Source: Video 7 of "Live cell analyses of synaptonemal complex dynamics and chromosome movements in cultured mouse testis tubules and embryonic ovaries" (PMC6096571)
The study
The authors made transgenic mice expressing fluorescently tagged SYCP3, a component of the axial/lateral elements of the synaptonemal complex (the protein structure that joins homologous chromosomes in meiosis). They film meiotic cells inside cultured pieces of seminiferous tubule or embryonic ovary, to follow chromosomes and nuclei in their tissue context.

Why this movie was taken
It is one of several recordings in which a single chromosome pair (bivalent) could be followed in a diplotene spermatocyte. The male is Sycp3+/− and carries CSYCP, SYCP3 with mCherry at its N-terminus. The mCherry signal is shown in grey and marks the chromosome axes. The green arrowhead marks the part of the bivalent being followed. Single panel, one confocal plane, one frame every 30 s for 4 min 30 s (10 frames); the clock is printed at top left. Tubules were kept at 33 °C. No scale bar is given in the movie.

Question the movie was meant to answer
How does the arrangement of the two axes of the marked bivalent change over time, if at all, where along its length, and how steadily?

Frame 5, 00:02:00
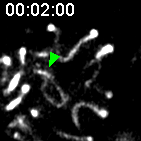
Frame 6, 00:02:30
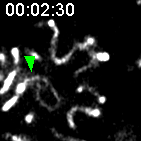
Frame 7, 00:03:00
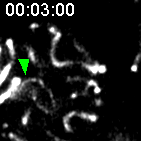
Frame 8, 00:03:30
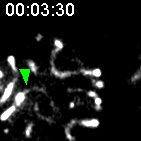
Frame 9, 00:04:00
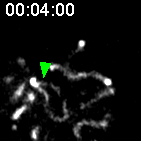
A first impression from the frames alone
Two strands replace the single joined segment, but one remains much brighter than the other. Frames: one line at 2:00, an arch with a wider fork at 2:30, faint and broken strands at 3:00-3:30, then two strands diverging close to a bright end at 4:00-4:30. The inner strand is clearly the stronger one next to that end. Established: loss of the central region lets the axes separate. Inference: the split may have moved toward the end within about two minutes. The unequal signal could instead mean that both axes still lie in one strand and the other strand is a second chromosome, or that SYCP3 is divided unequally between the homologs.

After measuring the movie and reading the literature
Bright strand is probably focus and overlap
In the last two frames one of the two strands that replace a joined chromosome segment really is more than twice as bright as the other near the chromosome end, but a companion movie of the same nucleus at another depth shows both strands already apart half a minute earlier and a neighbouring chromosome's strand touching the bright one, so the sudden change is probably mostly refocusing and the cause of the imbalance is unproven.

First, what cannot be tested: there is no z-stack, so neither a focus change nor an overlap can be proved here.

In diplotene the homologs of a bivalent come apart, and each SYCP3-coated axis should carry similar signal. A bright joined segment gives way to two strands that meet at a bright end, and the inner one is stronger: 2.7 times at 4:00 and 2.3 times at 4:30, in 2 of 2 frames, one bivalent. The two sides of the loop earlier give 0.7-1.4 in frames 1-6, but 1.45 and 2.07 in frames 7-8. In the last two frames the excess covers about 20 pixels, roughly 1.6 um, and the strands are equal just beyond.

Video 8, presented as another bivalent, is the same nucleus at another depth. The planes match at 0:00 and at 4:00-4:30 (r = 0.84-0.90) and poorly in the seven frames between (0.37-0.64, overlapping the controls of 0.29-0.50). At 3:30 the bright rod is in Video 8 while the same path in Video 7 is at about a third of it after correcting for contrast; at 4:00 it is in Video 7 too. Allowing 3 pixels of misregistration weakens this, as Video 7 then reaches 525. In the overlay the rod's tail meets Video 7's inner strand and the outer arch starts from the same blob. The 3:30-4:00 step is thus probably mostly refocusing. Real opening between 0:00 and 3:30 is still likely, since the segment looked joined in both movies at 0:00; when it happened is not resolved.

The brightness has an ordinary candidate. At 4:30 in Video 8 the bright strand ends in a Y, one branch being the inner side of the loop, the other running towards bivalent d. A contact is seen in 2 frames and a clear Y in 1. Rod 848, branches 292 and 240, outer strand 214. Against it, the rod exceeds the branch sum in both frames, the d axis cannot be traced along the rod, and earlier it runs elsewhere. End enrichment of the tag is known, and defocus of the broken outer strand may contribute. Truly unequal or doubled SYCP3 is not excluded: bivalent b of Video 6 shows 1.9-3.1 in three frames, though its bright strand also looks double. Expansion microscopy shows SYCP3 bifurcation at a much finer scale.

The paper plots this bivalent's opening from single planes: a jump between 2:00 and 2:30, then a fall by 4:30. I found no comment there on brightness or depth. For this bivalent, single-plane lengths may be confounded by depth; I claim nothing for the other four.

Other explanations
(a) Real opening towards the end. Some opening between 0:00 and 3:30 is likely (about 60%): at 0:00 both movies, in nearly matching planes, show one joined segment, and at 3:30 two strands are seen. This can coexist with A. That it happened within the two minutes the reader named, at 2:00-4:00, is about 30%: Fig. 7f jumps between 2:00 and 2:30, but falls from about 1.0 to 0.3 um between 3:30 and 4:30, and the planes do not match in between. (b) Both axes of c still joined in the bright strand and the outer strand foreign, about 10%. For: the bright strand forks. Against: the outer strand shares the bright end and closes the loop with the inner one. (c) SYCP3 truly unequal between homologs, or one lateral element locally doubled, about 15%. For: ratio 2.1-2.7; similar imbalance in bivalent b of Video 6; branch sum too small. Against: equal beyond about 1.6 um; a foreign axis touches where the excess stops; bivalent d has equal strands. (d) Only defocus of the outer strand, about 20%. For: it breaks up in both frames, and ratio 2.07 along the loop at 3:30. Against: the strands are equal just beyond the bright stretch. (e) Noise or saturation, under 3%.

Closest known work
PMC6096571 (opened; source, nearest for the event): same bivalent, discontinuous opening plotted; leaves strand brightness and depth untreated. PMC7320163 (opened, passages; nearest for a doubled strand): expansion microscopy of mouse spermatocytes shows occasional bifurcation of each SYCP3 strand and fraying at strand ends that increases by late pachytene/early diplotene; same protein and stage, but fixed and far finer than the micrometre-scale Y here. PMC3386160 (opened, passages): SC proteins persist at paired centromeres in diplotene; explains joined ends, not unequal strands. PMC9887526 (opened, passages): SYCP3 bulges on desynapsed elements, in diakinesis, fixed. PMC6596450 (opened, passages): SC disassembly in rye. Left as new: only an unexplained live inequality in one or two bivalents, plus the caution about depth.

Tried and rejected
Saturation as the cause of the ratio: rejected. Width of the summing window: no effect. Left-hand bar mistaken for the chromosome end: it abuts the arch at 2:30-3:30, so the end is uncertain there. Automatic registration failed at 2:00 (offset 74,-28); a constrained search gave 2,36 with r = 0.37, at control level. Following the d axis along the rod: not possible. Fork-to-end speed: not attempted, because the plane changes. Successive Video 7 frames correlate only 0.36-0.66 after shift, except 0.81 for the last pair, so the 3:30-4:00 step (0.49) is not by itself exceptional.

